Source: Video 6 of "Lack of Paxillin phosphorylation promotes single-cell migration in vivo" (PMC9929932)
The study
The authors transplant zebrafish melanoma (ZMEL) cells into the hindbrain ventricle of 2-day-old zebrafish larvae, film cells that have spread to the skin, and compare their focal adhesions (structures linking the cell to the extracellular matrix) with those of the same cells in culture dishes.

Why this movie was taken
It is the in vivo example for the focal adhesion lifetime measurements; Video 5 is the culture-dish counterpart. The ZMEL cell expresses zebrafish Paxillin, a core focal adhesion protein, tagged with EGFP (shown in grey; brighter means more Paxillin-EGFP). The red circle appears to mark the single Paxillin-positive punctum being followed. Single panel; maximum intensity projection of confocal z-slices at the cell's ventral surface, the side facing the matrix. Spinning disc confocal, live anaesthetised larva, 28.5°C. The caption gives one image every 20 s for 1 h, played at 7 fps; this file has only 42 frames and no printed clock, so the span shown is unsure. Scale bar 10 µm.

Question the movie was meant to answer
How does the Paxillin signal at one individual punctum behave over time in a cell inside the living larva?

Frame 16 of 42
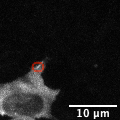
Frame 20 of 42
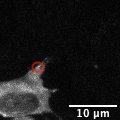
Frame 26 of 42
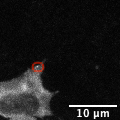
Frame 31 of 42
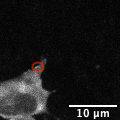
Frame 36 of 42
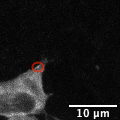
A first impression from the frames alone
A Paxillin-poor notch at the cell edge seems to move inward, become a round pocket, then stretch into a band. Seen: in frames 14-19 a dark wedge indents the outer flank of the neck base. By frame 21 cytoplasm has refilled that flank and a round Paxillin-poor area about 1-1.5 µm wide lies just inside, close to where the notch was. It persists through frames 23-31 and is a long band roughly parallel to the nuclear edge by frames 33-41. The notes treat the thinning flank and the later Paxillin-poor area as separate. Their continuity suggests that the edge folded or ruffled over and enclosed fluid or a piece of matrix (a macropinosome-like vacuole), or that the cell is draped over a skin structure. Established: many cancer cells take up fluid by macropinocytosis into vesicles of about this size. Inference: enclosure. Simple refilling of thin cytoplasm and unrelated arrival of an organelle remain possible. The pocket is only partly dark, as expected if cytoplasm above or below it is projected through.

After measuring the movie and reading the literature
Dim stripe inside a cell, not proven engulfment
In one melanoma cell in a living fish, a dim dip at the cell edge is followed by an enclosed dim patch that lengthens into a stripe, but the movie cannot show whether the cell swallowed anything, folded over something, or simply has organelles there.

The deciding tests could not be run: the file has no unprojected slices and no membrane, fluid, matrix or organelle marker. What follows concerns one event in one cell; none of four other movies opened shows it, and all four are weak tests.

The cell holds one tapered arm on to the skin matrix while its nucleus slides away. The first reader saw a notch in the arm's flank become an internal pocket and then a band, and suggested enclosure of fluid or matrix.

The sequence is partly borne out. The file has 28 distinct images, about 9 min at 20 s. In frames 14-20 the flank is dim but not empty: 53-86 grey levels at the points measured, against 8.7 outside and 122-148 in the neck, while the outer edge advances. So the notch is thin or dim cytoplasm, not an open inlet, in this projection. At frame 21 a patch enclosed by brighter cytoplasm appears, and it is enclosed in 15 of 15 images from then on. Before that, brightness slopes smoothly to the edge. The patch lengthens from 1.6 to 3.0-4.8 µm at nearly constant width, unsteadily.

Some measurements favour the enclosure reading. The change is abrupt, within one image step, and by one measure dip and patch are only 0.3 µm apart, though segmentation gives 0.9 µm. Others oppose it. The patch neither rounds up nor travels inward; it drifts -0.05 px per step while the nuclear edge retreats 1.4 µm. The bright rim weakens in frames 30, 31, 33 and 40. The projection covers only 2 µm of slices, so a small vesicle would tend to be hidden under brighter cytoplasm. A faint dim patch existed in frames 1-11, above noise, but 1 µm away and missing in frames 14-20, so it counts only weakly.

I judge a thin or indented zone, or organelle-filled cytoplasm, more likely together (about 75%) than a vacuole (about 17%). Stillness does not choose between them, because the anchored neck is still too. The paper shows such cells against skin matrix with a collagen fibre bending, which makes draping plausible, not shown.

The paper passages and figures I opened do not discuss the feature; Fig. 2C crops to the neck. Ruffle closure into macropinosomes is established with membrane markers in 122 formations. What remains new is one unmarked look-alike, of low interest. Raw slices around frames 19-23 would be the decisive check.

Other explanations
1. Enclosure as a macropinosome-like vacuole, about 17%. FOR: abrupt enclosure at frame 21, size 1.2-1.6 µm, flank fills at the same step, dip and patch nearly touching by one measure. AGAINST: dip never at background level; the patch lengthens rather than rounding or shrinking; no inward travel; no marker. The barrier falls to 6-13 in frames 30, 31, 33 and 40, unlike a steadily sealed body.
2. Draping over or indentation by matrix or a neighbouring cell, about 37%. FOR: narrow, elongated, nearly stationary; cells lie against skin matrix and a collagen fibre bends near one. AGAINST: no matrix channel; neck is stationary too; 2-px excursion at frame 31.
3. Organelle-filled cytoplasm, about 38%. FOR: beside the bright perinuclear area, partly dark: 59-75 in five of six sampled frames (103 at the fixed point in frame 30, when the patch had moved) against 101-130 in left cytoplasm and 44-53 in the nucleus. AGAINST: sudden appearance, no marker.
4. Local focus or z-cropping effect, about 8%. FOR: frame 39 is globally brighter and slices were cropped. AGAINST: frames 20-21 correlate at 0.964 with a similar fine-contrast index (0.092, 0.096), so no whole-field jump. A local effect is not excluded.

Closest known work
Nearest opened: PMC8355319 (passages read). Same: a surface ruffle closes to leave an enclosed compartment. Differs: macrophage-like cells, 3D lattice light-sheet, membrane and PI3K-product markers, 122 formations with sealing shown. What is left as new here: only an unmarked, projected look-alike in one melanoma cell in live skin. 
PMC8042924 (passages read): Rac1-driven ruffles and macropinosomes, with markers. 
PMC9929932 (source paper; passages read): same movie, feature not discussed in what I read. 
Abstracts only, not opened: PMC2966440 (ruffles folding back), PMC5018483 (macropinocytosis in cancers), PMC12912265 (zebrafish yolk cell macropinocytosis), PMC9376816 (nuclei deforming round slender obstacles; relevant to draping, but the indented body is the nucleus). 
Searches 20-22, 28-30 and 33-34 returned no paper on this sequence in zebrafish melanoma; they match titles and abstracts only.

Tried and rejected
A fixed-box darkest-point search locked on to the outer edge in frames 9-21, so a test needing brighter cytoplasm on all sides was used. Applied to other movies it found mainly nuclear structures, lettering, inter-adhesion gaps and image corners, so it gives no rate. V1's dark slit rejected: its green level is 18-29 against 31-32 outside in the first samples, though 32-35 in some later ones. Whole-field focus jump at 20-21 rejected. Claim that the pocket pre-existed at the same place, made in my first draft, narrowed: the early patch is real above noise but 1 µm away and absent in frames 14-20. Claim in that draft that the contrast test was beaten from frame 34 corrected: the patch stays lowest in 15 of 15, with two near ties.

